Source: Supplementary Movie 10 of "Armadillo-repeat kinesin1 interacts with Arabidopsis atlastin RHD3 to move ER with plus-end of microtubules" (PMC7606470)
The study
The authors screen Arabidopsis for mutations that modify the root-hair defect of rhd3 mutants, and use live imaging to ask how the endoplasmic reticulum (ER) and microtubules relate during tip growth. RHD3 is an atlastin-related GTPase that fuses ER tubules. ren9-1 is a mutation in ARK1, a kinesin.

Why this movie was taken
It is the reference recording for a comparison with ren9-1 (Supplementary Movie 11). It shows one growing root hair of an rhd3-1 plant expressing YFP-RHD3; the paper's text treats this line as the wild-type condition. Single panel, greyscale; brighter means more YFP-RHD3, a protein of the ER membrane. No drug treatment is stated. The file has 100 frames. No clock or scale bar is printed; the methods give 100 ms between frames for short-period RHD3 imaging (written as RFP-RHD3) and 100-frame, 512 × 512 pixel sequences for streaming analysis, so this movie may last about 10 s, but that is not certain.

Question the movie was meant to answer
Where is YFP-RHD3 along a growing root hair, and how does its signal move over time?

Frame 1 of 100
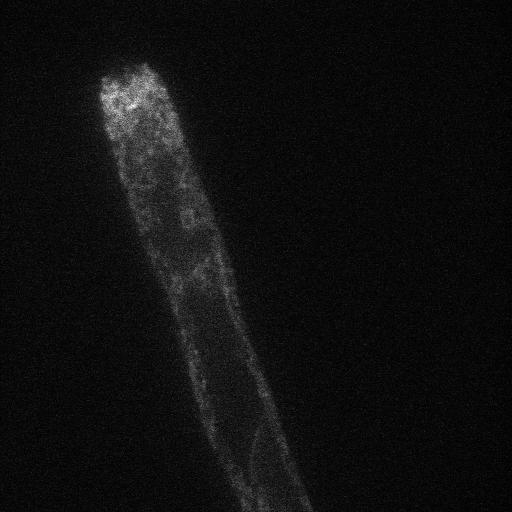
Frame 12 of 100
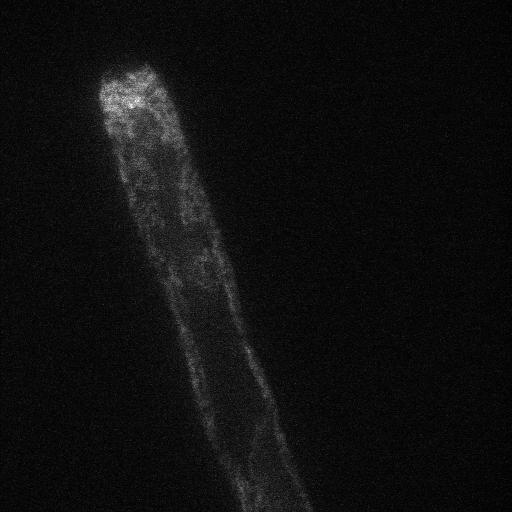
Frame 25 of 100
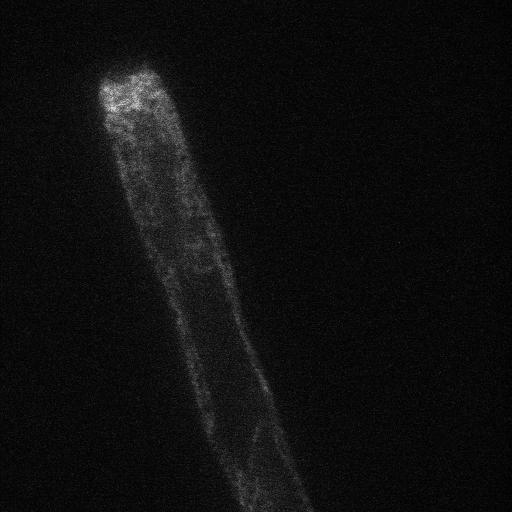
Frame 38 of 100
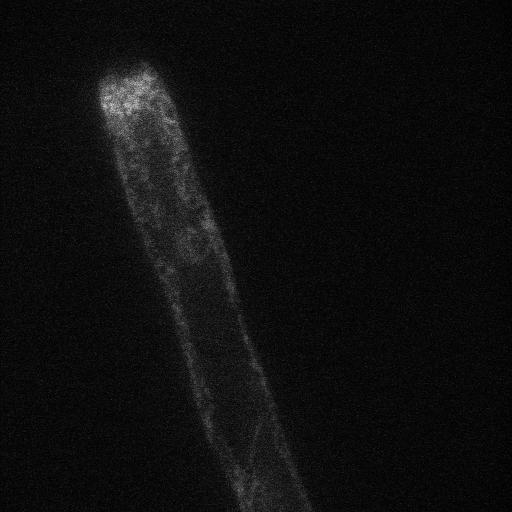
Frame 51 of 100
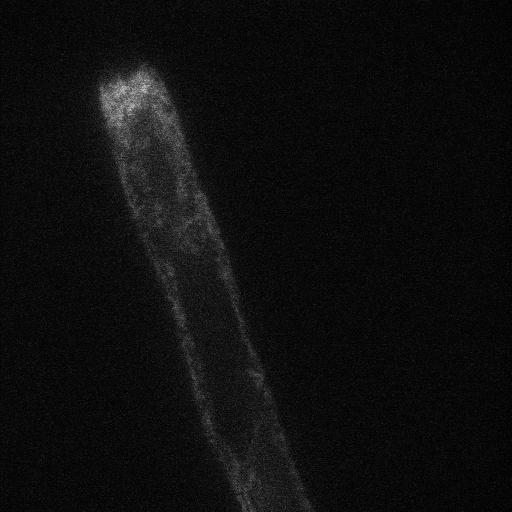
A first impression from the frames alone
The basal limit of subapical ER moves tipward by nearly a hair width while the tip stays still. In the frames, the basal edge of the YFP-RHD3-bearing ER in the shank shifts steadily tipward by about nine tenths of a hair width, and the dark interior behind it lengthens. The tip and the cap do not clearly advance. It is established that a growing hair normally keeps the vacuole front at a roughly steady distance from the tip, and that streaming circulates. By inference, ER is entering the subapex faster than it leaves in this plane, or a vacuole is advancing, or the return flow lies at other depths. The cap does not visibly thicken to match the influx, so the ER budget in this plane is open. If the hair often does this, the ER reserve behind the cap pulses rather than staying constant, which matters for any comparison with ren9-1.

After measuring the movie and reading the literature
Root hair's ER back edge slides tipward
In one growing root hair, filmed for probably 10 seconds, the back edge of the ER-rich zone slides about one hair width toward an almost motionless tip, at about the paper's fast ER streaming speed, so it is most likely ordinary movement of vacuole and cytoplasm, although no vacuole marker was imaged.

What is missing comes first. No vacuole marker, z-stack or motor inhibitor was imaged, so the nature of the dark interior, the ER volume and the cause are untested. The evidence is one hair in one plane.

A growing root hair keeps a bright plug of ER just behind its clear tip; behind that lie looser ER and a dark interior, presumably the vacuole. The first reader saw the back edge of the loose ER slide toward a still tip. That is real. The edge moves about 82 px in 100 frames (80-94 px for 30-60% thresholds; 64-101 px over all definitions), about one hair width, and tipward in 9 of 9 successive 10-frame comparisons at five thresholds. ER patches near it move the same way in the central and right lanes. Tip and walls shift by 4 px or less. The dark interior lengthens by about 60 px.

The reader's explanation divides. An advancing vacuole fits. Influx exceeding outflow does not, in this plane: the zone between cap and edge shortens to about 0.55, and its signal falls to 0.61-0.75 under five bleach references while its density rises. The cap stays at 0.91-1.05 of its start, depending on the reference.

Where does the lost ER go? Only a little returns in this plane: of 72 accepted lane-windows, 47 move tipward and 14 baseward, and these are mostly slow and near the cap. Escape to other depths is inference, and an oblique ER bridge passing through the plane remains the main rival.

Is it unusual? By the bar in Fig. 7a and 100 ms per frame, both uncertain, the edge moves at 0.6-1.0 µm/s, close to the reported maximum RHD3 streaming of about 0.9 µm/s, and about 1.3 µm/s in the control of Supplementary Fig. 4. In 1 of 2 testable other movies, Movie 5, a dark front advances, retreats about 0.4 hair width and advances again. In Movie 11 (ren9-1) one lane shows the edge moving baseward and one nearly still, so tipward advance is not general. Movie 6 shows only the cortex.

The paper neither describes nor plots this edge; its subapical length ends at the bright cap. The nearest paper, PMC3871054, reports a highly dynamic but subapical tonoplast in elongating wild-type hairs. What is left as new is a number for one excursion and its in-plane ER loss. Observation confirmed; ordinary vacuole motility and streaming is the best explanation, about 0.75; interest low.

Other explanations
1. Oblique ER bridge turning or sliding through the optical plane. For: bridge begins oblique, right side leads, left lanes are nearly still, and ER lost from the plane is not found in it. Against: the edge becomes transverse and all central lanes end at s about 150. Likelihood about 0.13 as main cause; may contribute.
2. Focus change or tilt. For: small width changes, about 70 to 74 px at s=200 and 72 to 68 px at s=390. Against: texture translates with good correlation, walls shift about 3.5 px or less. Likelihood about 0.07.
3. Net build-up of ER behind the cap. Against: in-plane total falls to 0.61-0.75. A volume gain at other depths cannot be excluded. Likelihood about 0.04.
4. Threshold or bleaching artefact. Against: five thresholds and the maximum gradient agree in direction. Likelihood about 0.01.

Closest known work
Nearest: PMC3871054 (opened by passages). GFP-TIP in elongating wild-type Arabidopsis root hairs: tonoplast highly dynamic, kept subapical; in ark1 and agd1 it sometimes protrudes into the apex. Same: moving tonoplast behind a clear tip zone, same gene (ARK1). Left as new here: a number for one excursion of the ER edge (about one hair width in 100 frames) and the matching in-plane ER loss, in one hair.
PMC3953408 (opened by passages): organelles move both ways in root hairs by circulation or reverse-fountain streaming. Differs: mitochondria and actin, no ER edge.
PMC3792037 (opened by passages): vacuoles approach the tip after latrunculin B. Differs: drug-treated.
PMC7606470 (source): ER streaming speed in the same line; no front tracking.

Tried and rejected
Net ER filling (in-plane signal falls under every bleach reference). Stage drift (tip and walls). Threshold choice. Translation of the dark interior at fixed length (basal edge moves only about 19 px). Withdrawn from my first draft: cap constant within 2% (partly circular; range 0.91-1.05); a general return flow in the left lane (slow, local and a minority); excursions 'tens of times faster than growth' for all hairs (in Movie 5 the retreat is only roughly eight times the tip speed). Failed or unusable: left-cortex kymograph; Movie 11 lane at offset -28; flow windows with correlation below 0.5 or at the lag limit.

